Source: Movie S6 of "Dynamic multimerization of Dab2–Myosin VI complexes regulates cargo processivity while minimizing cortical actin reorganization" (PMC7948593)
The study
The authors use purified proteins to test how the way myosin VI is joined to its cargo adaptor affects its movement along actin, and what moving motors do to an actin network like the one under the cell membrane.

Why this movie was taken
It belongs to the two-colour imaging of actin and motor together. There are no cells: biotinylated actin filaments are attached through neutravidin to a supported lipid bilayer on glass (a minimal actin cortex). The motor is a truncated myosin VI lacking its cargo-binding domain and permanently dimerized by a GCN4 leucine zipper; no Dab2 is named for this movie. In this assay motors are added at 200 nM with 2 mM ATP. Green is Alexa 488-actin, red is Cy3-myosin VI, and overlap looks yellow. Single merged panel, TIRF microscopy, a small close-up of one actin structure. Frame interval and scale are not given for this file; no clock or scale bar is printed.

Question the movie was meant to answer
How are actin and dimeric myosin VI distributed relative to each other over time, and does either distribution change?

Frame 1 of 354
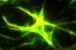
This is a minimal actin cortex built from purified parts. Actin filaments are tethered through biotin and neutravidin to a supported lipid bilayer, and because bilayers of this kind are usually fluid, the filaments can probably be dragged sideways. The motor, myosin VI, is known to step toward the pointed (minus) end of actin, opposite to most myosins. Here its cargo-binding domain is gone and a leucine zipper holds two motors together permanently, so no Dab2 is needed to pair them. A dimer whose heads sit on one filament can walk along it; if the heads grip two filaments, it could crosslink them or slide one past the other while ATP lasts. The experiment asks whether this activity redistributes actin, motor or both.

The network is already organised when the movie opens: actin forms a dense core from which several tapering bundles radiate, while only thin, faint filaments lie around it. Myosin VI overlaps actin along the arms, but its share of the signal is highest at the core and along a few bundle edges. That would fit motors walking inward to gathered pointed ends, an aster-like arrangement, yet filament polarity is not visible, and densely packed actin also simply offers more binding sites. One frame cannot show whether the motors built this structure.

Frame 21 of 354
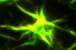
The actin is under changing mechanical load, most clearly in the long arm that began with a bent tip. At first the bend and tip shift together toward the core, and a thin bundle beside the arm merges into it. Dimers gripping neighbouring filaments could do both, drawing the arm inward and zipping filaments together. Between frames 11 and 14 the outer segment suddenly swings into line with the arm, then reaches farther outward. A tether or crosslink probably gave way and released the bend, or the tip engaged another filament; the outward reach shows this is not simple contraction. The neighbouring long arm starts to bow. On the far side, a long faint filament loses its outer part over the first nine frames or so, until only a short, slightly brighter side branch is left at the core, as if it were being reeled in, although breakage or loss from the surface could also shorten it. The actin is therefore mobile, as expected on a fluid bilayer.

Myosin VI stays richest in the core and at the base of the remodelled arm. Its broad distribution holds while the actin beneath it rearranges, though thermal bending may contribute.

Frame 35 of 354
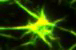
Slack is leaving two neighbouring long arms. The wavy arm flattens first, by about frame 26, and the curved one beside it reaches outward, then becomes nearly straight by frame 33. Both stay joined to the core, so they have probably been pulled taut between the core and an outer anchorage, by dimers sliding filaments or drawing them in. Release of a bent bundle could look similar, and the outward reach again argues against simple inward collapse. On the far side, a short bundle splays away from the core from about frame 30, so filaments separate there while elsewhere they align.

Myosin VI now shows a clearer gradient: the two core patches broaden and nearly join, while the outer arms become relatively actin-rich. This is the first hint of redistribution and fits dimers walking inward toward pointed ends, though local actin packing could contribute. The motor-rich edge along the straightened arm may partly reflect an offset between the two colour channels.

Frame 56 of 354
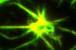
The core is compacting while its arms are pulled straight, as expected if dimers bridging filaments draw actin inward against outer anchorages. The broad lobe feeding the lower arm withdraws gradually into the core, leaving a thin, straight bundle whose far end reaches outward. Material may therefore be sliding both ways along that arm, probably because its filaments have mixed polarity. Nearby, a bent bundle straightens, and a faint outer filament becomes continuous with a short core branch, forming a slack curve not yet under tension. Opposite, the core's side prong rounds into a rim and a gap widens to the outlying bundle, so a weak link has probably failed. From about frame 53, the upper spike splits in two.

Myosin VI now bridges the two core patches, while the core's interior pocket stays actin-rich. However, the long side arm carries motor more evenly by frame 56, weakening the earlier suggestion of steady outer-arm depletion.

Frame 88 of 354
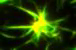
The core keeps gathering actin and motor, while one arm gives way. The lower arm, recently pulled thin and straight, kinks partway along by about frame 72 as its outer end turns aside. The stretch between kink and core then holds its actin until frame 82 and loses about half of it in the next two frames, leaving only an outer piece. A loss that abrupt is not bleaching: the kink suggests that tension was redirected sideways, and the link then snapped, slid apart or lost its tethers. Two long arms on the opposite side lose their outer reach from about frame 72. In the long side arm the tip recedes steadily while its middle gains a little actin, consistent with dimers reeling filaments inward. Compaction is uneven: a spike grows from the core's underside, the arm base beside it frays, and the outlying clump joins a curved band beneath the rim.

Myosin VI's two patches are now one mass that narrows the actin-rich pocket, and the long side arm becomes relatively motor-poor. That revives the case for inward accumulation, although a near-saturated core cannot separate walking motors from motors carried in with the actin.

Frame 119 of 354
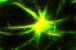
Dimers are probably still pulling actin into the core, now also tightening its loose side and capturing nearby filaments. The tangled band beneath the rim pulls into a straight bundle by frame 119, while the outlying filament beyond it bends around frame 109 and swings nearly into line with it. A dimer gripping both could do this, although a lost tether might also let the filament swing. The slack curve noted earlier loses most of its sag between frames 96 and 119, so it has probably been drawn taut. The upper long arm regains its outer reach and meets a neighbouring bundle, so its earlier retreat was not a lasting reeling-in, whereas the long side arm stays short; the small gap at the upper arm's base closes.

Myosin VI spreads from the core along the rim's upper edge, where actin is also bundling, while the rim's far side stays actin-rich. The long side arm loses about a sixth of its actin while its motor signal stays level, so its share of motor rises. Bleaching cannot explain this, because actin over the whole field falls by only about 2%. Filaments are probably leaving the arm while motors stay or are replaced, which again weakens the case for steady motor depletion of the arms.

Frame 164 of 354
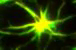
The core is consolidating on its loose side, probably because dimers bridging filaments zip and draw them together. The rim shrinks in stages: its upper gap fills by about frame 145, and from about frame 149 its main hole opens outward into a notch as the strand closing it from below lets go. What remains by frame 164 is a small actin-rich clump against the core, so the rim both contracts and breaks open. The bundle beneath it and the outlying filament join at a sharp bend by about frame 127, then straighten into one arm rooted in the core, supporting capture over a filament merely swinging free.

Tension is not uniform. The long side arm, previously straight, becomes wavy from about frame 141. Its tip stays the same distance from the core, so it is not being shortened; instead its root shifts along the core's flank and bends the inner part of the arm. The slack curve below it stays nearly flat. The upper long arm loses its outer link, and its base reopens into two strands from about frame 149.

Myosin VI now fills the formerly actin-rich lower flank of the core, while the clump left by the rim remains motor-poor. Dense actin alone therefore probably does not set motor enrichment, although saturation hides ratios within the core.

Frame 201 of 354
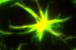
The clearest sign yet of filaments being reeled in comes from a faint filament that joins one of the core's arms from the side. Its free end recedes steadily until only a stub remains by frame 201, while the inner part of the arm it meets gains more than half again as much actin. Dimers gripping both could slide the filament along the arm toward the core; bleaching or breakage could shorten it, but would not by itself thicken the arm.

The motor-poor clump left by the rim loosens from about frame 183, partly blending into the core flank and leaving a faint tangle. Strands beneath the core gather into one wedge, while their link to an outlying filament disappears. The arm built by capture kinks and loses most of its outer reach, so that straightening did not last. The long side arm straightens, then hooks at its tip by frame 201.

Myosin VI rises together with actin where actin gathers: in the thickened arm the two grow in step, and in the new wedge motor grows faster than actin. Both stay actin-rich compared with the core, but the motor is following the gathered filaments, either bound to them as they arrive or loading afterwards.

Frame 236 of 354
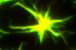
Bundles with neighbouring roots are being zipped together at the core, as expected when dimers bridge adjacent filaments. The upper spike nearest the upper long arm shortens from about frame 213, while the filament that continued from its tip swings toward that arm. By about frame 229 this filament has let go of the spike and its lower end rests on the arm's root, so it has changed partner. By frame 236 the spike's base has merged with the arm's, mostly closing the split there, and the arm runs straighter. Beneath the core, the frayed wedge tightens into a narrower, longer spike, so bundling here comes with outward reach.

The kinked arm built by capture strengthens its outer link. A loose filament folds against a faint strand already running outward from the arm's tip, and by frames 219 to 222 the two have zipped into one thicker strand; by frame 236 a second, fainter strand diverges from the elbow. The side stub on the opposite arm vanishes, consistent with finished reeling-in but also with breakage or bleaching.

Myosin VI extends from the core into the long side arm's base and the merged root, while the lower spike's tip stays actin-rich. Motor enrichment thus grows where bundles converge, although merging actin could carry motors in.

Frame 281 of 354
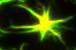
Motor-driven zipping can evidently be reversed and re-formed with a new partner. The filament that had changed to the upper long arm's root swings upright between frames 242 and 246 and sinks into the merged root, which loosens into a faint tuft by frame 251 and separates from the arm. The tuft then shifts across the core and sharpens into a spike beside its neighbour by frame 281, so the earlier merger did not last. A thin curved filament now continues from its tip, perhaps a remnant of the same filament. Dimers letting go of one bundle and gripping another could do this, though thermal swinging may help.

The arm built by capture shows a force balance: one outer strand tilts away and separates from the elbow by about frame 273, and the arm straightens toward the remaining strand, as expected if both had been pulling. The lower spike shortens, and the upper long arm's outer end bows.

Myosin VI fills the core's narrower, compacted top. Along both long arms its share rises because actin is lost while motor stays level or falls less; in the upper arm about a quarter of the actin goes. Actin beside the core stays motor-poor, so enrichment is not simply inward depletion of the arms.

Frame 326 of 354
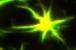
Tension is being redistributed among the core's arms rather than pulling all of them in. The arm along the former rim's upper edge loses its bend and is nearly straight by frames 319 to 326, and the capture-built arm straightens through its old elbow by about frame 311, as expected if dimers at the core draw in slack against outer anchorages. The upper long arm does the reverse, bowing progressively into a pronounced curve. The core and the arm's outer part do not approach each other, so this is not buckling between converging ends. Instead the arm's base widens and meets the core lower on its flank, so it is probably being dragged sideways at its root, or filaments sliding along it are adding length. The long side arm keeps its length.

Myosin VI holds the core and surges into the shared root of the long side arm and slack curve until about frame 305, then recedes, and the long side arm itself becomes relatively motor-poor again as its motor signal falls slightly and its actin rises. The capture-built arm's base gains actin by frame 326 with a matching gain of motor, so motors and filaments gather there together. Both spikes above the core persist, so their re-formation has been fairly stable.

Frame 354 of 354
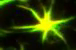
Dimers at the core are probably pulling slack out of the upper long arm, so its bowing did not progress to collapse. Its broad base draws into the core and the curve resolves, mostly from frame 340, into two straight segments meeting at a sharp kink. Straight segments on either side of a kink suggest tension, with a tether or crossing filament holding the bundle sideways there, although a local break in the bundle could also bend it. The two spikes above the core zip together at their bases. The thickened base of the capture-built arm thins while its outer part gains actin and, even more, motor, so that gathering was temporary and some filaments may be sliding outward with motors on them.

Myosin VI extends from the core along the base of the former rim's upper arm from about frame 336, where its share rises mainly as actin thins, while the neighbouring actin clump stays motor-poor. The outer upper arm has also become relatively motor-rich, its actin dwindling faster than its motor. By the end, motor and actin are still concentrated in one core with remodelling arms, a dynamic balance rather than full contraction; inward walking remains possible but unproven.

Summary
Myosin VI dimers can walk along one actin filament or grip two, so on a fluid bilayer they can bundle, slide and pull tethered filaments. Here they probably turn a loose, already branched actin structure into a compact aster-like core with changing arms. Times are frame numbers because no interval is given. At frame 1, motor is richest in two patches around an actin-rich pocket. By frames 33 to 56 the arms have straightened and motor bridges the patches; by frame 88 they form one mass. One arm kinks at about frame 72 and its link to the core fails abruptly between frames 82 and 84. By frame 164 the open rim has shrunk, broken open and become a clump, and an outlying filament has been captured as a new arm. Later, arms shorten, lengthen, bow, split and zip (frames 201 to 354) without all being drawn in; the long side arm keeps its length from about frame 111 on. The final state is one motor-rich core under uneven tension. Polarity and forces were not visible, so inward, pointed-end-directed walking remains an inference.

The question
The movie answers this partly. Actin and myosin VI overlap throughout, with motor relatively richest in the core and actin relatively richer in spike tips, the clump beside the core and, at times, the arms. Both distributions change. Actin goes from an open, pocketed structure (frame 1) to a core that is most compact by about frame 88 and then grows, while motor goes from two patches to one mass (frames 56 to 88) that persists to frame 354 and steadily fills the former pocket. There is no steady depletion of motor from the arms: its share along the long side arm falls to frame 88, rises to about frame 270 and falls again, and the upper long arm ends more motor-rich than it began because its actin dwindles faster. The movie cannot show whether motors walked inward or were carried with actin, because the core is nearly saturated. No comparison is shown within it, but in the study's companion movie with monomers the network stays an open mesh with only scattered bright motor spots, and in its dimer field a loose network gathers into many asters. That supports pairing of heads as the cause of gathering, although the two movies differ in brightness and field.

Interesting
First, the clump left by the rim stays motor-poor beside a motor-rich core (frames 164 to 354), whereas other places where actin gathers gain motor in step. Its filament polarity or packing may disfavour motor retention. Confidence is moderate; polarity-marked filaments and single-motor tracking would test this.

Second, the aster does not fully contract: the upper long arm bows and kinks by frame 354 while others straighten, and the core and that arm's outer part do not approach each other. Outer anchorages and mixed polarity may balance the pull. I am fairly sure of the shape changes, less of the cause. Varying neutravidin tether density, or cutting single arms with a laser and measuring recoil, would test it.

Third, bundles and filaments change partners: a filament moves from a spike's tip to the upper long arm's root by frame 229, the spike's base merges there by frame 236, loosens by frame 251 and re-forms beside another spike by frame 281. Dimers may act as reversible crosslinkers, though thermal motion could contribute. Confidence is moderate to low, since filaments are hard to follow individually. Sparse filament labelling, ATP titration and monomeric motors would test it.

